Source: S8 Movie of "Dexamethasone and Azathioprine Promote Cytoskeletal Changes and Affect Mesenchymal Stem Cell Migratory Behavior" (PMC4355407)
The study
The authors culture mesenchymal stem cells (MSCs) isolated from human term chorionic membrane with azathioprine (AZA, 1 µM), dexamethasone (10 µM) or the drug vehicles for 24 h or 7 days, and examine viability, nuclear and cell shape, actin, focal adhesion kinase and migration.

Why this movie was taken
It is the 7-day AZA condition of the migration assay; other movies show control, vehicle and other drug conditions. After treatment, cells were detached, plated on fibronectin-coated glass-bottomed dishes (2 µg/ml) in medium with 10% serum for 1 h, then filmed. Single panel, phase microscopy, 10x objective, no fluorescent marker. The coloured dots and lines are overlaid on the cells and appear to be tracks of individual cells; the paper does not explain the movie's colours. One frame every 10 min for 20 h, 121 frames; printed clock 01:00 to 21:00, apparently hours:minutes. No scale bar in the frames shown.

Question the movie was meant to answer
How do MSCs treated with AZA for 7 days move over 20 h, in speed and in the path each cell takes?

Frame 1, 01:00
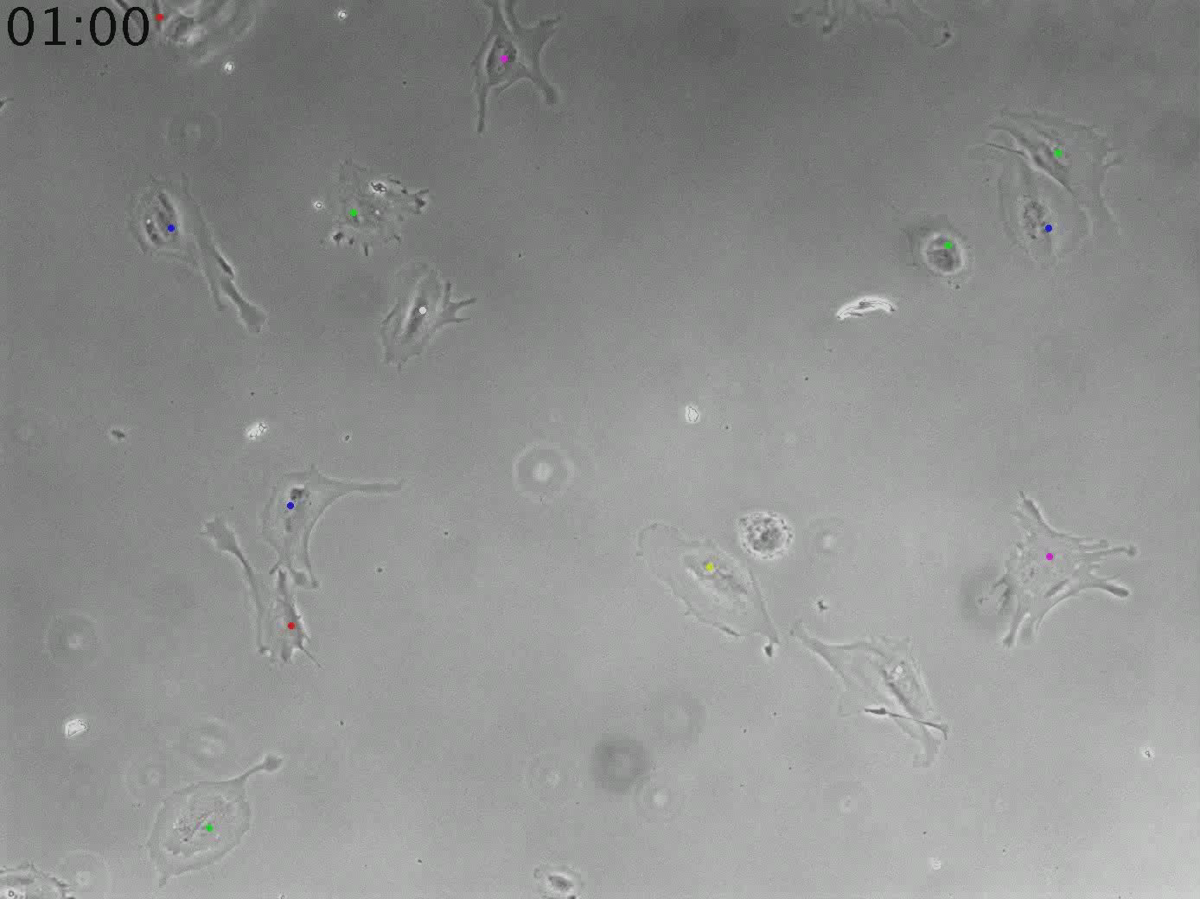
These are mesenchymal stem cells from human chorionic membrane, exposed to azathioprine for 7 days, then detached and replated on fibronectin. Such cells normally bind fibronectin through integrins, whose adhesions signal through focal adhesion kinase. Actin polymerisation, driven largely by Rac, pushes out a thin lamella, new adhesions hold it, and myosin contraction pulls the body forward and frees the rear. Azathioprine is a purine antimetabolite; in T cells its thioguanine nucleotide product blocks Rac1 activation, so an effect on protrusion or directional persistence is plausible here, but one condition without its control cannot show it.

The clock's 01:00 probably marks the hour allowed for attachment. Most cells have already adhered and flattened, with thin, low-contrast lamellae around a thicker nuclear region, so a week of drug has not abolished attachment or spreading. Their shapes differ: some are broad, some have several arms, others have a long narrow process, and one small cell is fringed with short spikes, probably still spreading or retracting. A few compact, thick cells are weakly spread or perhaps unhealthy. The cells are sparse, with few contacts, so most can move without neighbours blocking them. Each tracked cell carries only its starting dot, so speed and path are still unknown, and a long process alone does not tell us front from rear.

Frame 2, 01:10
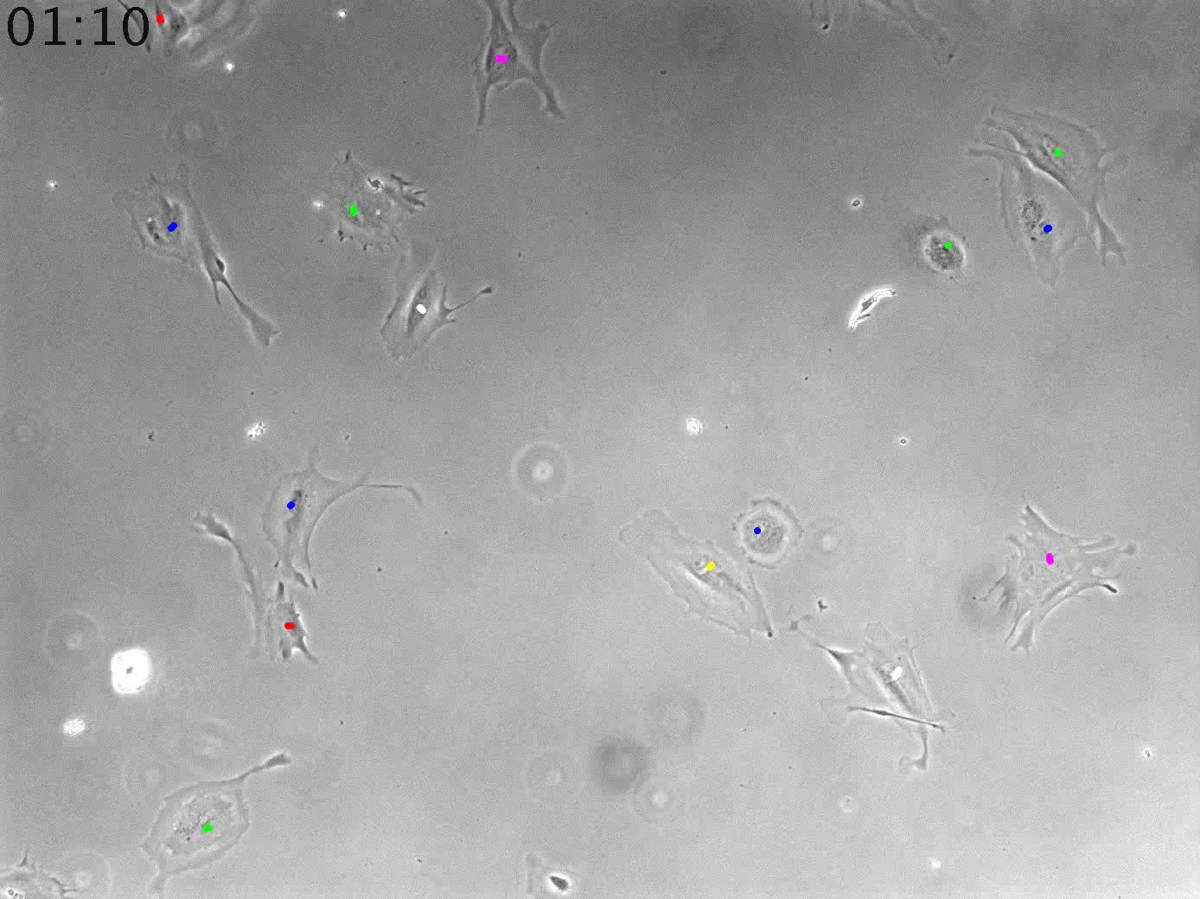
The cells are remodelling their edges much faster than they move their bodies: most tracks are still barely longer than a dot, while protrusions change clearly within 10 min. One cell beside the small spindly pair has narrowed its broad side arm to a thread with a curved tip, probably because actomyosin pulled membrane back while the tip stayed anchored. Another has replaced several short arms with one long, knob-ended process. The broad elongated cell in the centre has advanced its lamella at one end and slightly drawn in the other, an early hint of polarity, although its nucleus has hardly shifted.

The granular round cell beside it now has a thin skirt all around, as expected of isotropic, actin-driven spreading on fibronectin. I had called such compact cells possibly unhealthy; this one is alive and was simply late to spread. A new phase-bright, round cell has also appeared, probably just settled or drifting, so the population is not synchronised.

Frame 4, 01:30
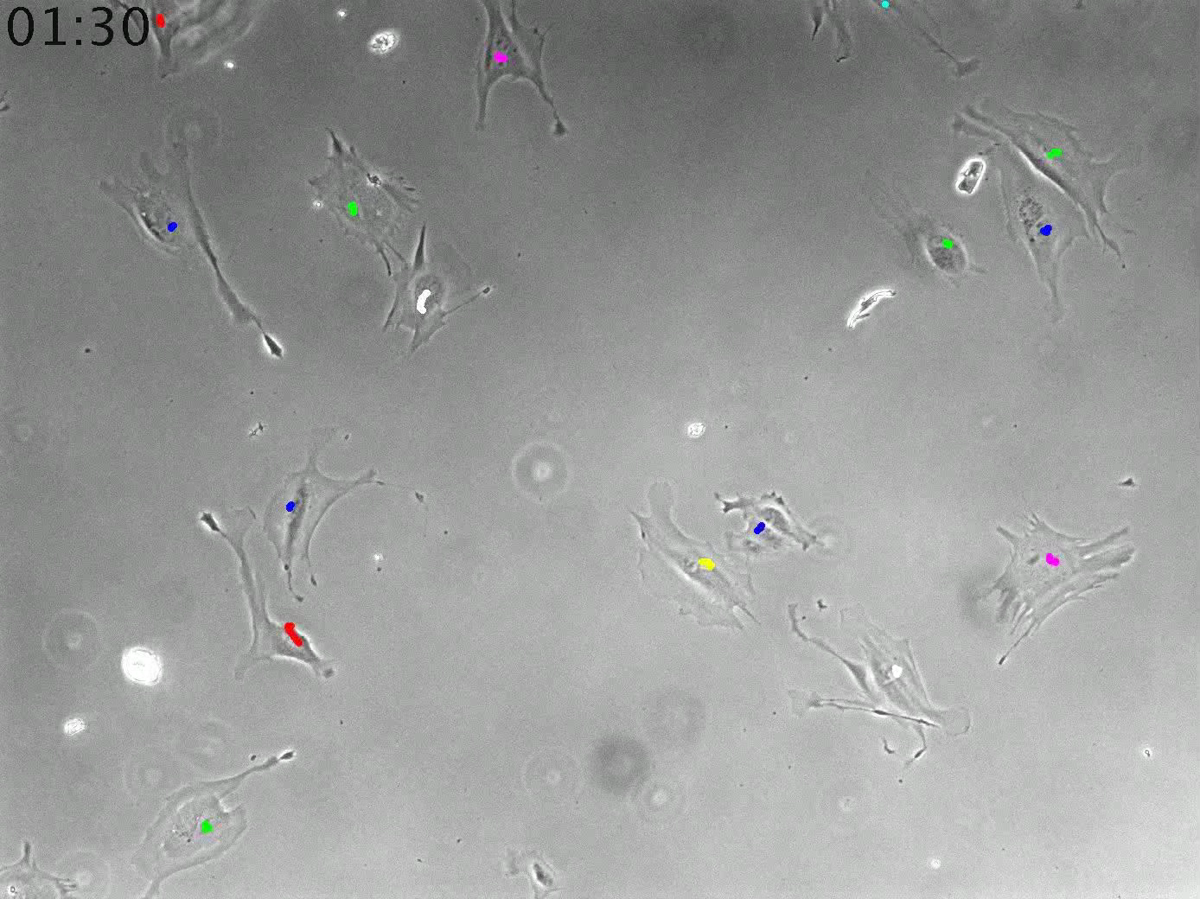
The population is moving from spreading into polarised migration, though most cell bodies still hardly move. The late-spreading cell in the centre has broken symmetry: its even skirt became ragged and ruffled within 10 min, then resolved into two opposing arms. Probably Rac-driven protrusion became confined to a few sites while contractility pulled in the edges between them.

The small spiky cell now looks continuous with the long knob-ended process beside it, so my "spindly pair" was probably one cell, joined by a lamella too thin to see clearly. Its spiky edge smoothed, and its body then shifted away from the neighbour above, mostly in the last 10 min. That neighbour's thread has thinned further, leaving a bead at its far end, which supports retraction from an anchored tip.

The cell with the knob-ended process has raised a sharp new arm, and its body has moved the same way. Protrusion and some translocation therefore persist after AZA; whether they are slower needs the control.

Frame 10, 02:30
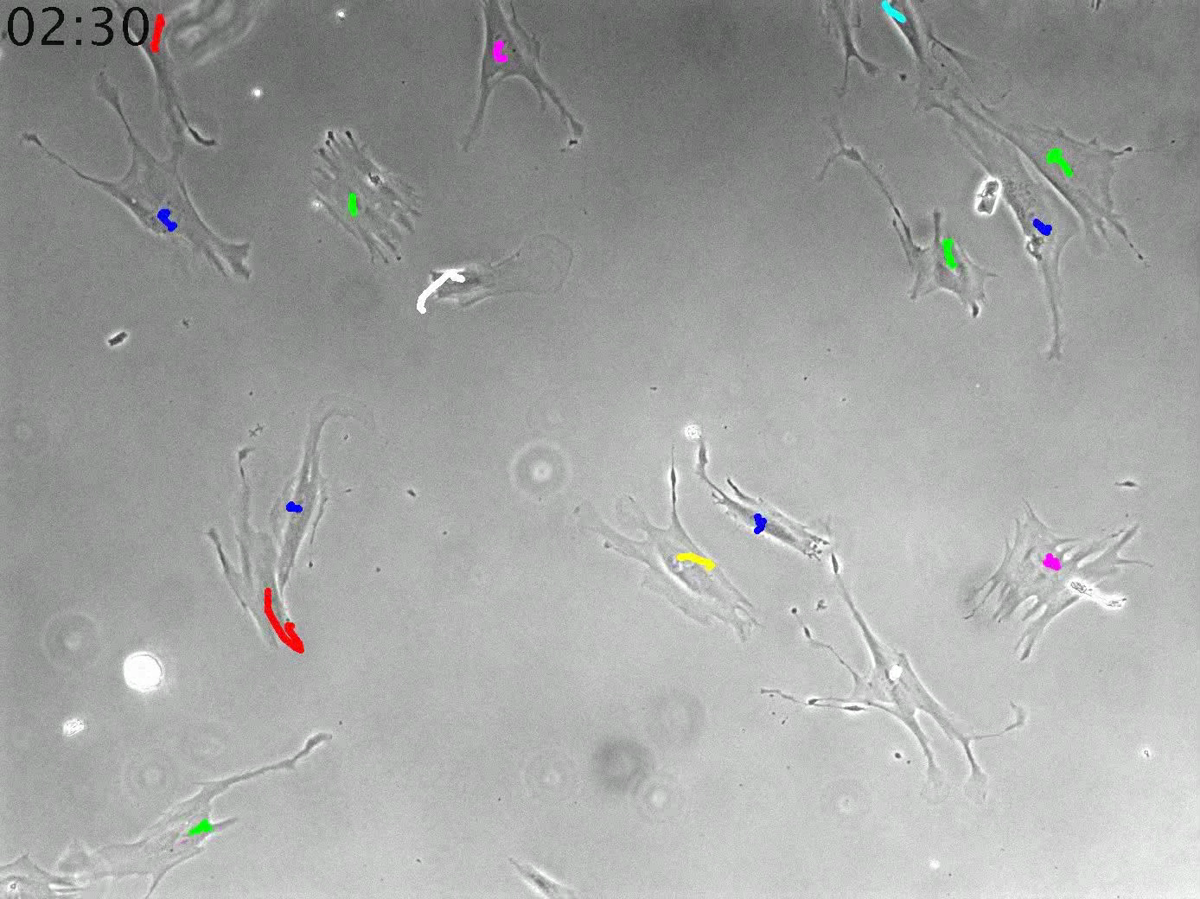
The cells are now committing to fronts and rears, but only some turn that polarity into travel. The clearest is the one that raised a sharp arm: it gathered in its several arms, then spread one broad, thin lamella and moved its body toward it. Probably one dominant Rac-driven front replaced competing protrusions.

The small cell I described as moving away from the neighbour above reversed after about 02:00, its body following new lamella along its long process toward that neighbour. A former tail can thus become a front. The cell at the upper left, a different one, shortened its long, knob-tipped process while growing two arms opposite, yet its nucleus barely moved.

Others extend without travelling: the late spreader became a spindle, and by 02:20 a process from the cell below had reached one of its ends while its other end touched a small phase-bright particle. A ribbed cell keeps parallel ridges, probably held by adhesions, almost in place. Motility after AZA is strikingly uneven.

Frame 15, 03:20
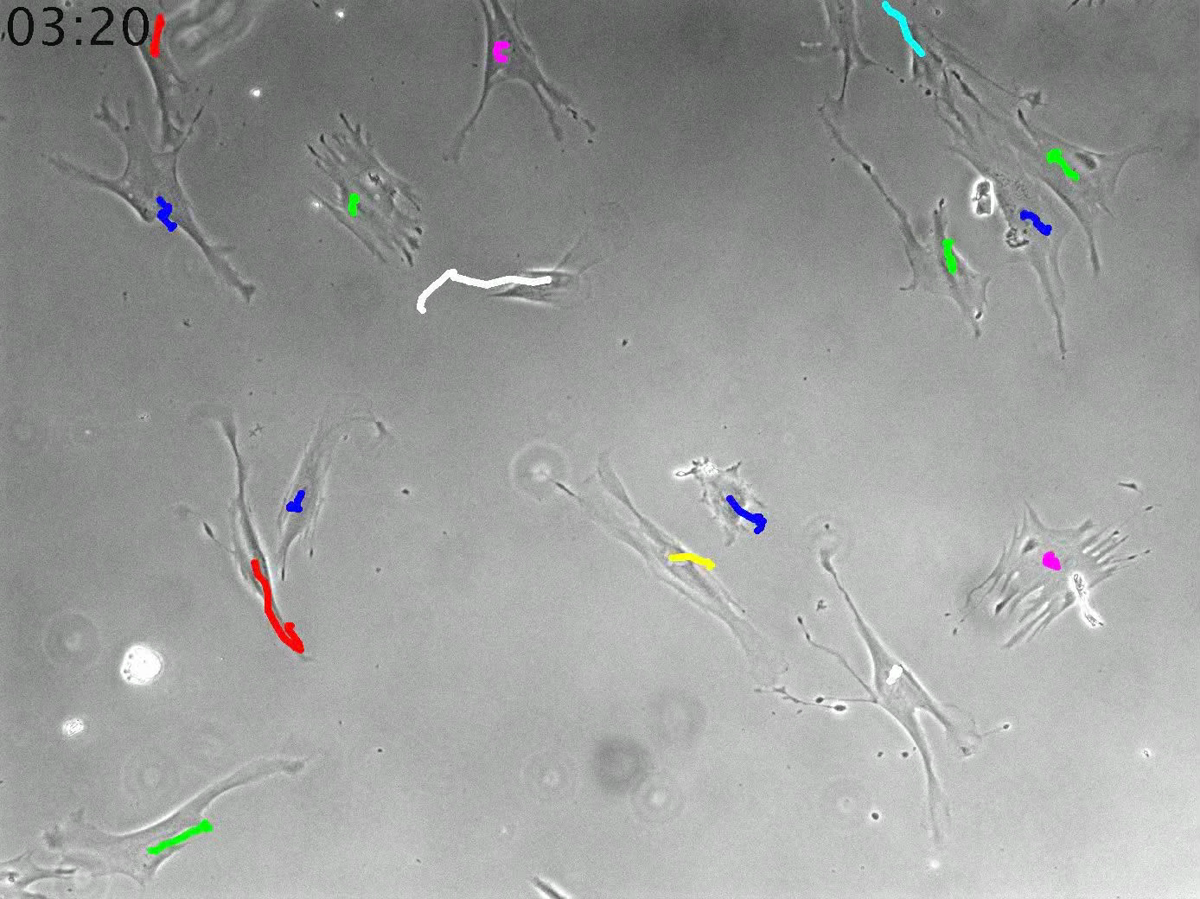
The cells now show two ways of turning polarity into displacement: steady crawling and sudden release. The cell that had spread one broad lamella has moved its body steadily into the ground that sheet had covered, leaving a nearly straight path, so persistent travel remains possible after AZA. In the cell at the lower left, the body moved away from its long process, which shortened slightly behind, so here that process acts as a tail. The red-tracked small cell kept following its long processes; one grew a fanned tip while the other thinned, suggesting competition between two fronts.

The late spreader I described as extending without travelling stayed a spindle until 03:00, one tip on the phase-bright particle, the other touching a neighbour's process. Within 10 min it became short and spiky and its body was pulled toward the particle end; by 03:20 it was respreading there, so the bright spot among its ruffles is probably the particle rather than cell body. The end touching the neighbour probably detached and recoiled under actomyosin tension. Contact may have triggered this, but one event cannot prove it. Both ribbed cells remain anchored.

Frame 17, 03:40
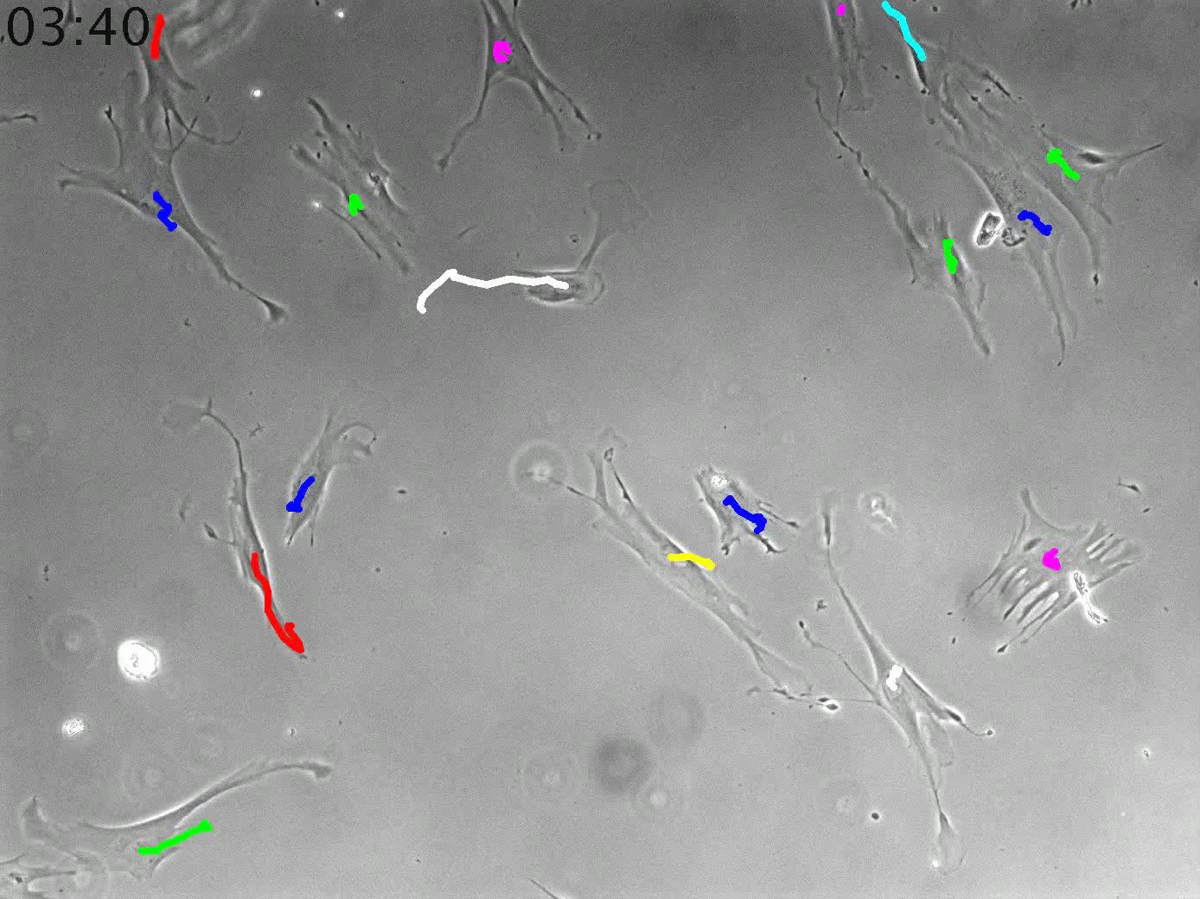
Cells are now redistributing protrusion among several sites, and bodies move only where the rear lets go. In the steady crawler, the front has divided: one branch carries a fan-shaped lamella on a stalk, while a smaller rounded lamella remains ahead of the body, which has advanced only slightly. Two competing fronts could soon bend its path. The small cell beside the red-tracked one drew in its rear and shifted its body toward its curved front, mostly after 03:30, as expected when rear adhesions yield to contractility.

The upper-left ribbed cell, which I had called anchored, lost much of its flank spread within the last 10 min and became narrow and multi-armed; its centre stayed put, so release was partial. The recoiled late spreader has reduced the ruffles around the phase-bright particle, which now lies close to its body, and extended new spikes opposite. In the lower-left cell, the long process has lengthened again while the body moved away, so it is not simply a retracting tail.

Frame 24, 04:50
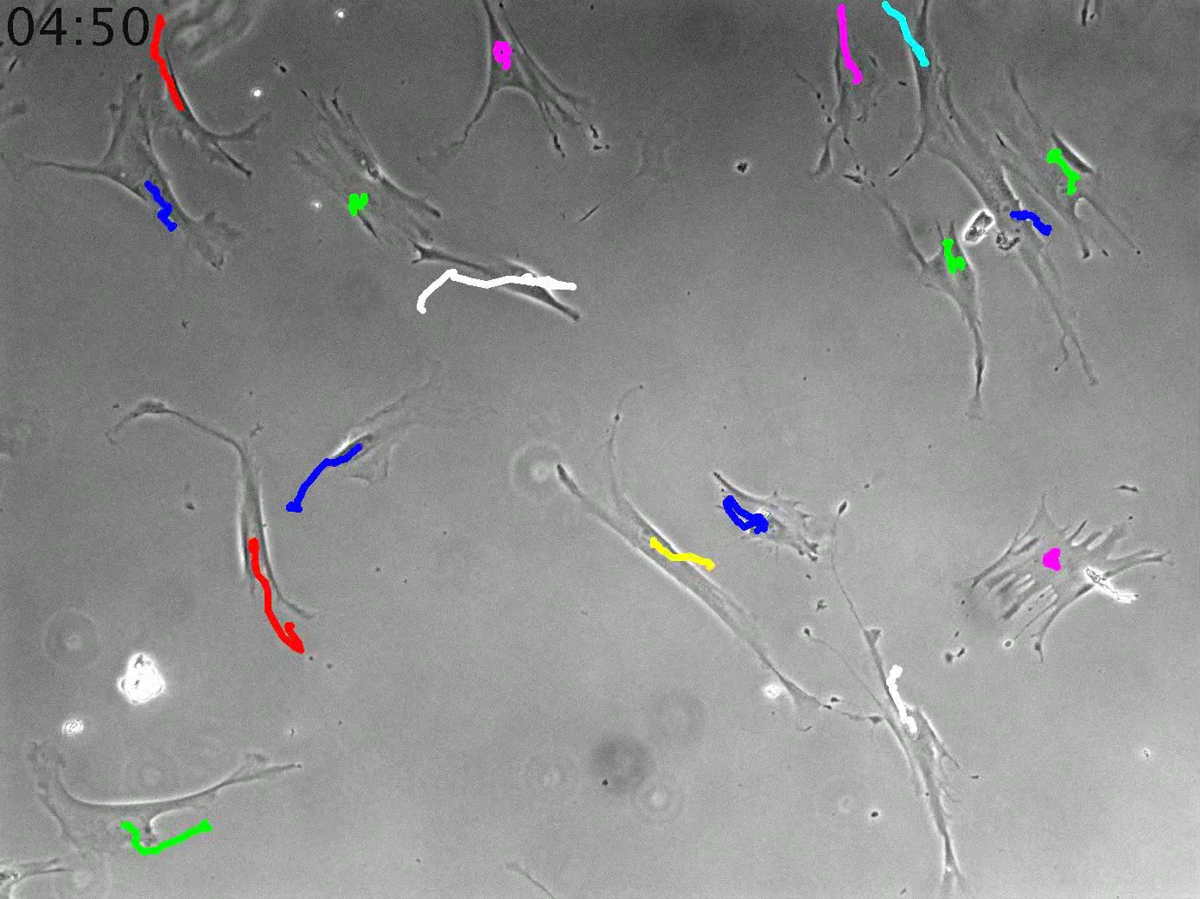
The cells are swapping roles: polarity that looked settled is being lost in some and gained in others. The steady crawler's fan-shaped front narrowed by 04:00. By 04:20 the cell had become a spindle, with a new process pointing back along its path beside the ribbed neighbour's extending arm, and its body stalled. My guess that its path would bend was wrong. Probably neither front won, although contact may also have contributed.

The cell beside the red-tracked one is now the clear traveller: it drew in its rear and spread a broad, thin lamella, and its body followed. The red-tracked cell lengthens processes at both ends, and its body barely moves, as expected if opposing pulls balance. The late spreader rounded up at 03:50, respread, and its track doubled back, so movement gave almost no net displacement.

The upper-left neighbour's long process gave way mainly after 04:40, suggesting abrupt adhesion failure under tension. After AZA, speed and direction both fluctuate within about an hour.

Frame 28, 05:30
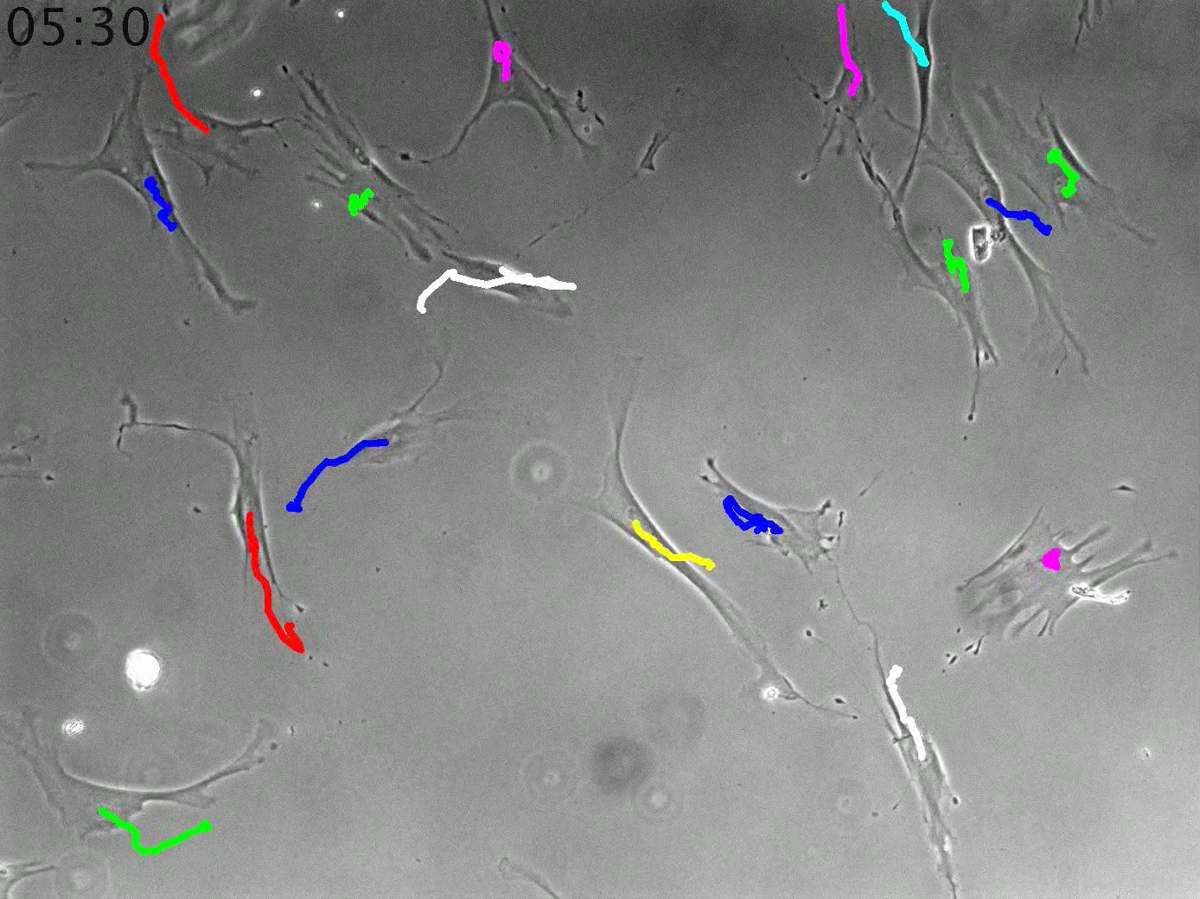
Cells are now settling competition between protrusions, and bodies shift toward the winning side. In the broad elongated central cell, the blunt forward arm shrank by 05:10 while the thin process beside it widened into the main front, and the body moved that way. Its far end let go of the neighbour's process at about the same time, then trailed only a fine thread. Probably the lost rear adhesion freed the body as protrusion concentrated in one front.

The red-tracked small cell breaks the stalemate I described: its trailing process drew in to a knobbed stalk, and its body advanced slightly. Its leading process lost its fan and straightened, suggesting tension between an anchored tip and contracting body. The clear traveller beside it split its lamella by 05:00, yet kept moving as its path bent.

The former steady crawler became compact by 05:10 and respread, its body now retracing its path. The right-hand ribbed cell remodels its ridges without travelling.

